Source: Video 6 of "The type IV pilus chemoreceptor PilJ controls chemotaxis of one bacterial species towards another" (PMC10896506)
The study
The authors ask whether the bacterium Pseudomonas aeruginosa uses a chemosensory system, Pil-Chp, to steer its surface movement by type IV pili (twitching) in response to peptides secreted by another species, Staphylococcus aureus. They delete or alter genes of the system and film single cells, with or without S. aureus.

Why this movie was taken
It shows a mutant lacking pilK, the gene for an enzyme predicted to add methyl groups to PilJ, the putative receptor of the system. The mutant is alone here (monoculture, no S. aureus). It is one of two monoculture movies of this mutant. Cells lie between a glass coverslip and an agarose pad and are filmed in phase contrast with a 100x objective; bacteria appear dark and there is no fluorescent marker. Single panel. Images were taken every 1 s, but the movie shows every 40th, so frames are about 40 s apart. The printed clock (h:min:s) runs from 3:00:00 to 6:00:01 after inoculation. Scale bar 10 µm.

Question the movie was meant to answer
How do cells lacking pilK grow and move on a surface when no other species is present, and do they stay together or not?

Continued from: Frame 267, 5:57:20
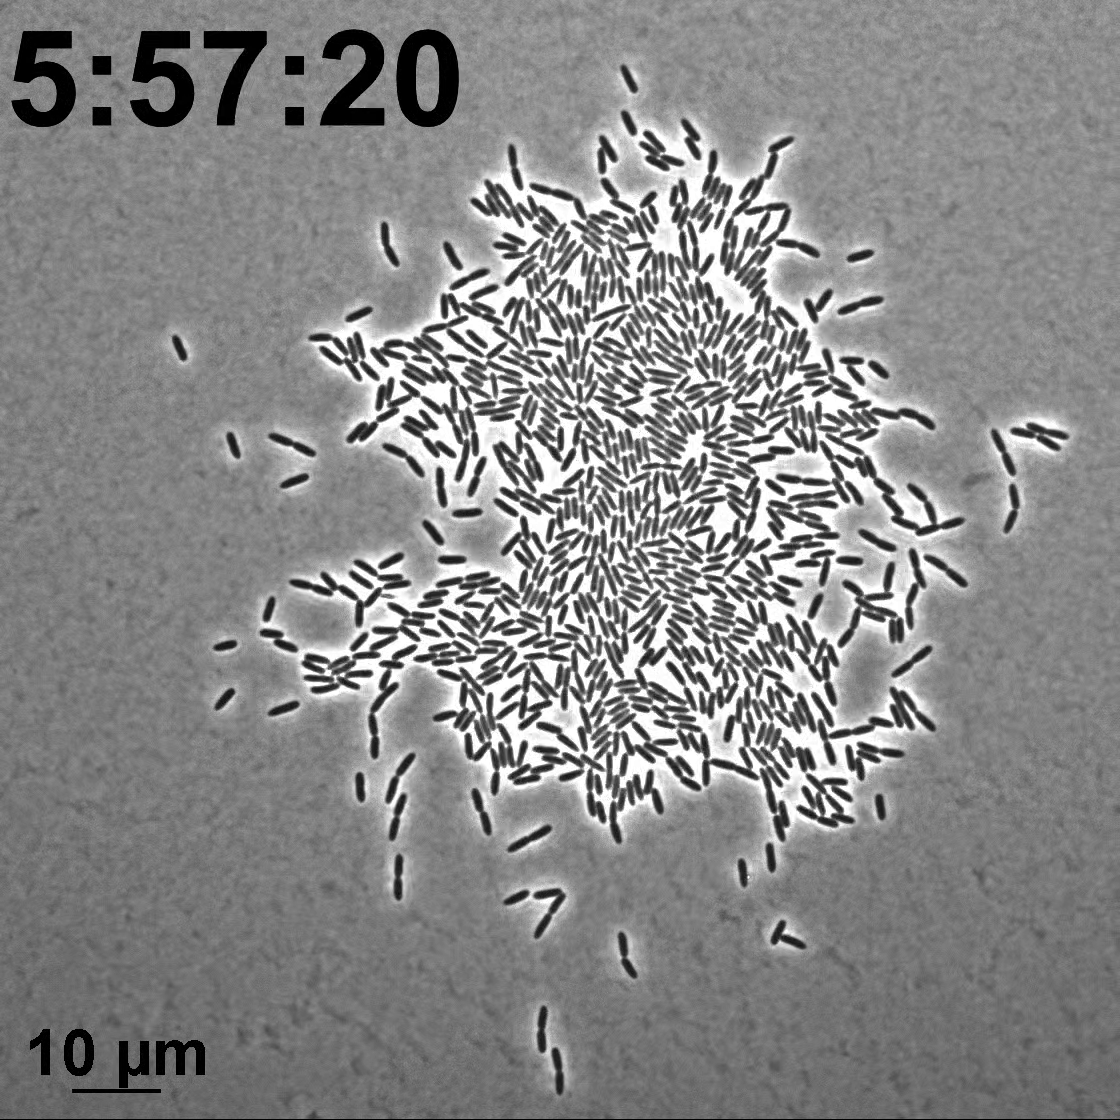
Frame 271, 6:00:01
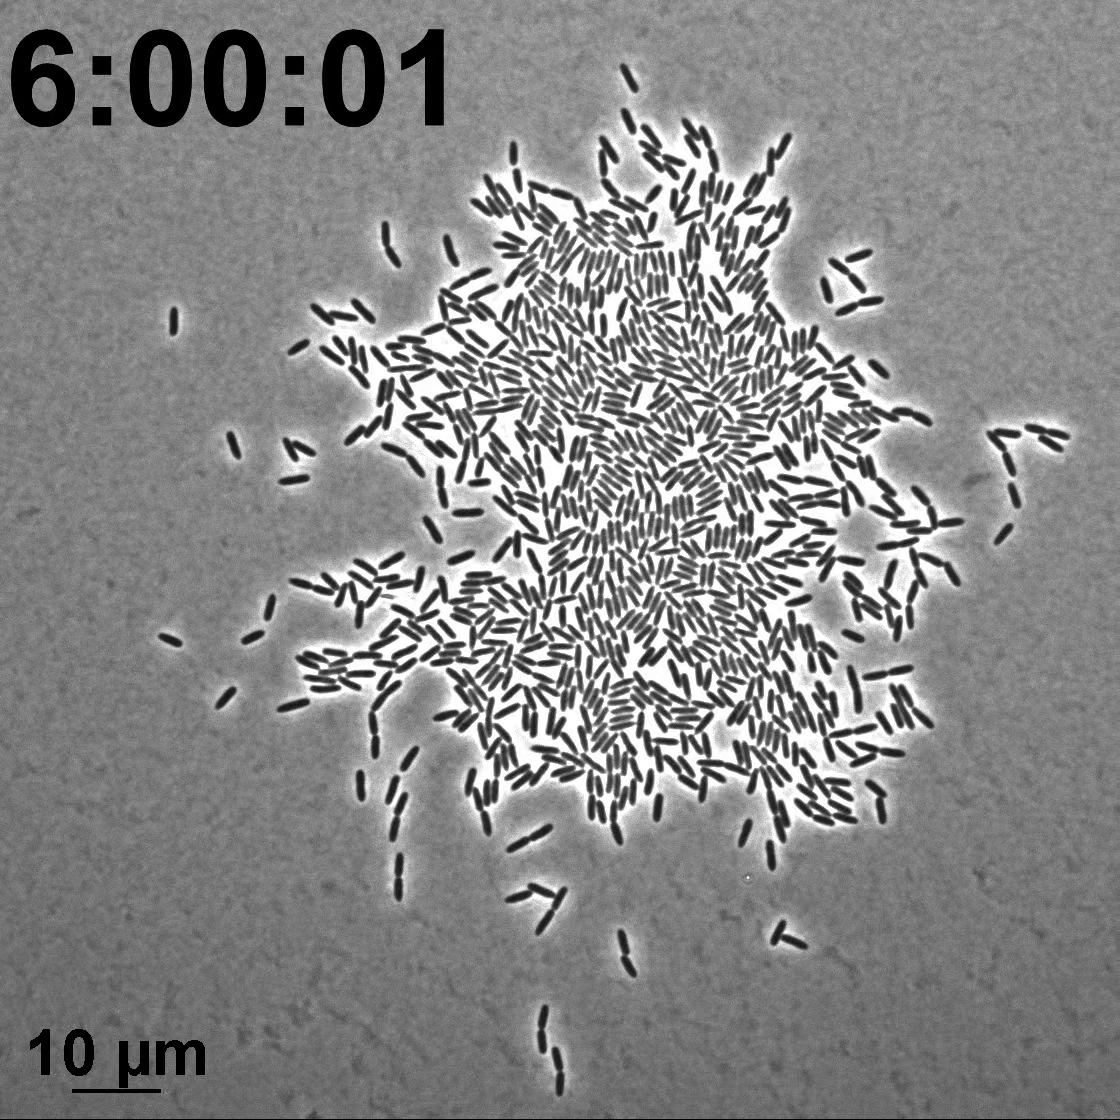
The mutant cells end the three hours still trading places between a crowded core and a wide fringe. Off one lower flank a lone rod travels about 6 µm outward at a steady 0.04 µm/s or so, another sustained slow run. The earlier travelling daughter gains about 3 µm by 5:58:40, then stops. Below the colony, a rod runs about 4–5 µm back toward the group after 5:59:20, so movement is not only outward. Off the opposite upper flank, rods leave the edge and gather with loose ones into a small separate cluster by 5:58:40, while the farthest rods below stay parked.

Inside, a central gap fills as another opens near the upper edge, consistent with mutual pulling.

Without PilK, then, cells grow from about 30 to roughly 900–1,000 and show movement best explained by working pili. Brief exits began at about 4:10 and lasting ones from about 4:43, with no *S. aureus* present, yet most cells remain together. Single-cell exit is not peculiar to the mutant: in the study's wild-type monoculture movie, rods also come loose by about 5:45. Altered PilJ adaptation might make exit earlier or more frequent, but one colony of each cannot show it.

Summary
*P. aeruginosa* rods probably move here by twitching, with type IV pili extending, gripping and retracting; pili are not visible. PilK should methylate PilJ and so help tune this machinery. From 3:00 to 3:24 a single-layer microcolony of about 30 mutant rods expands mainly by growth and pushing. By 3:44 packets surge outward in bursts, and by 4:09 the colony has several arms. A few rods detach from 4:10, but most of these early exits reverse. From 4:43 rods detach on several sides, and about ten are loose by 4:50, when the colony holds perhaps 250. By 5:10 exits outpace returns. Lone rods dash at up to about 0.2 µm/s, too fast for growth, then pause for minutes. Many rejoin neighbours in files, pairs and clusters. By 5:40 the farthest rod lies nearly 30 µm below the colony. At 6:00 roughly 900–1,000 cells form a crowded, rearranging core with a wide fringe of singles and small groups; about nine-tenths of cell area is still in the main group.

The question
The movie answers the question clearly for this colony. Cells lacking *pilK* grow well, doubling about every 35–40 minutes throughout. They move both as rafts and singly, without *S. aureus*. They stay together until about 4:40, apart from brief exits, then partly disperse: 4:54, 5:27 and 5:40 show increasing spread, while 6:00 shows most cells still in the main group. Exits occur on many sides, with no shared direction.

It only partly informs PilK's role. In the study's other movie of this mutant alone, the colony grows similarly but stays one compact raft to 6:00, with essentially no loose cells. A wild-type monoculture also sheds single rods and small groups, though mostly from about 5:40. So single-cell exit is neither universal in the mutant nor peculiar to it; earlier exit here could be the mutation or colony-to-colony variation. Pili are the likely motor: in earlier coculture work, cells without pilin could not leave the group singly (PMC6910820). The movie says nothing about the response to *S. aureus* peptides.

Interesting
1. Two colonies of one mutant behave oppositely, one dispersing and one staying compact. Undermethylated PilJ might lock lineages into different pilus or cAMP states, though founder history or pad conditions could also do this. The contrast is clear, its cause unknown. Many colonies per strain, with a cAMP reporter and re-growth of cells from each type, would separate heritable from local causes.

2. Widespread exit begins at roughly 200 cells, and individuals differ: between 5:54 and 5:57 one daughter travels while its sister stays. Exit could depend on density, time on the surface, rising cAMP or nutrients; sister differences could reflect unequal inheritance of pole-bound proteins or chance adhesion. Confidence is low on both causes. Different founder numbers, fresh-medium perfusion and lineage tracking of the 1 s images with labelled pili would test them.

3. Core packets realign and gaps open and close within about 40 s, while loose rods repeatedly link into files. Pili may both mix and bind cells. I am fairly confident of the mixing, less so of its cause. Deleting *pilA* or *pilT* in this mutant would test both roles.

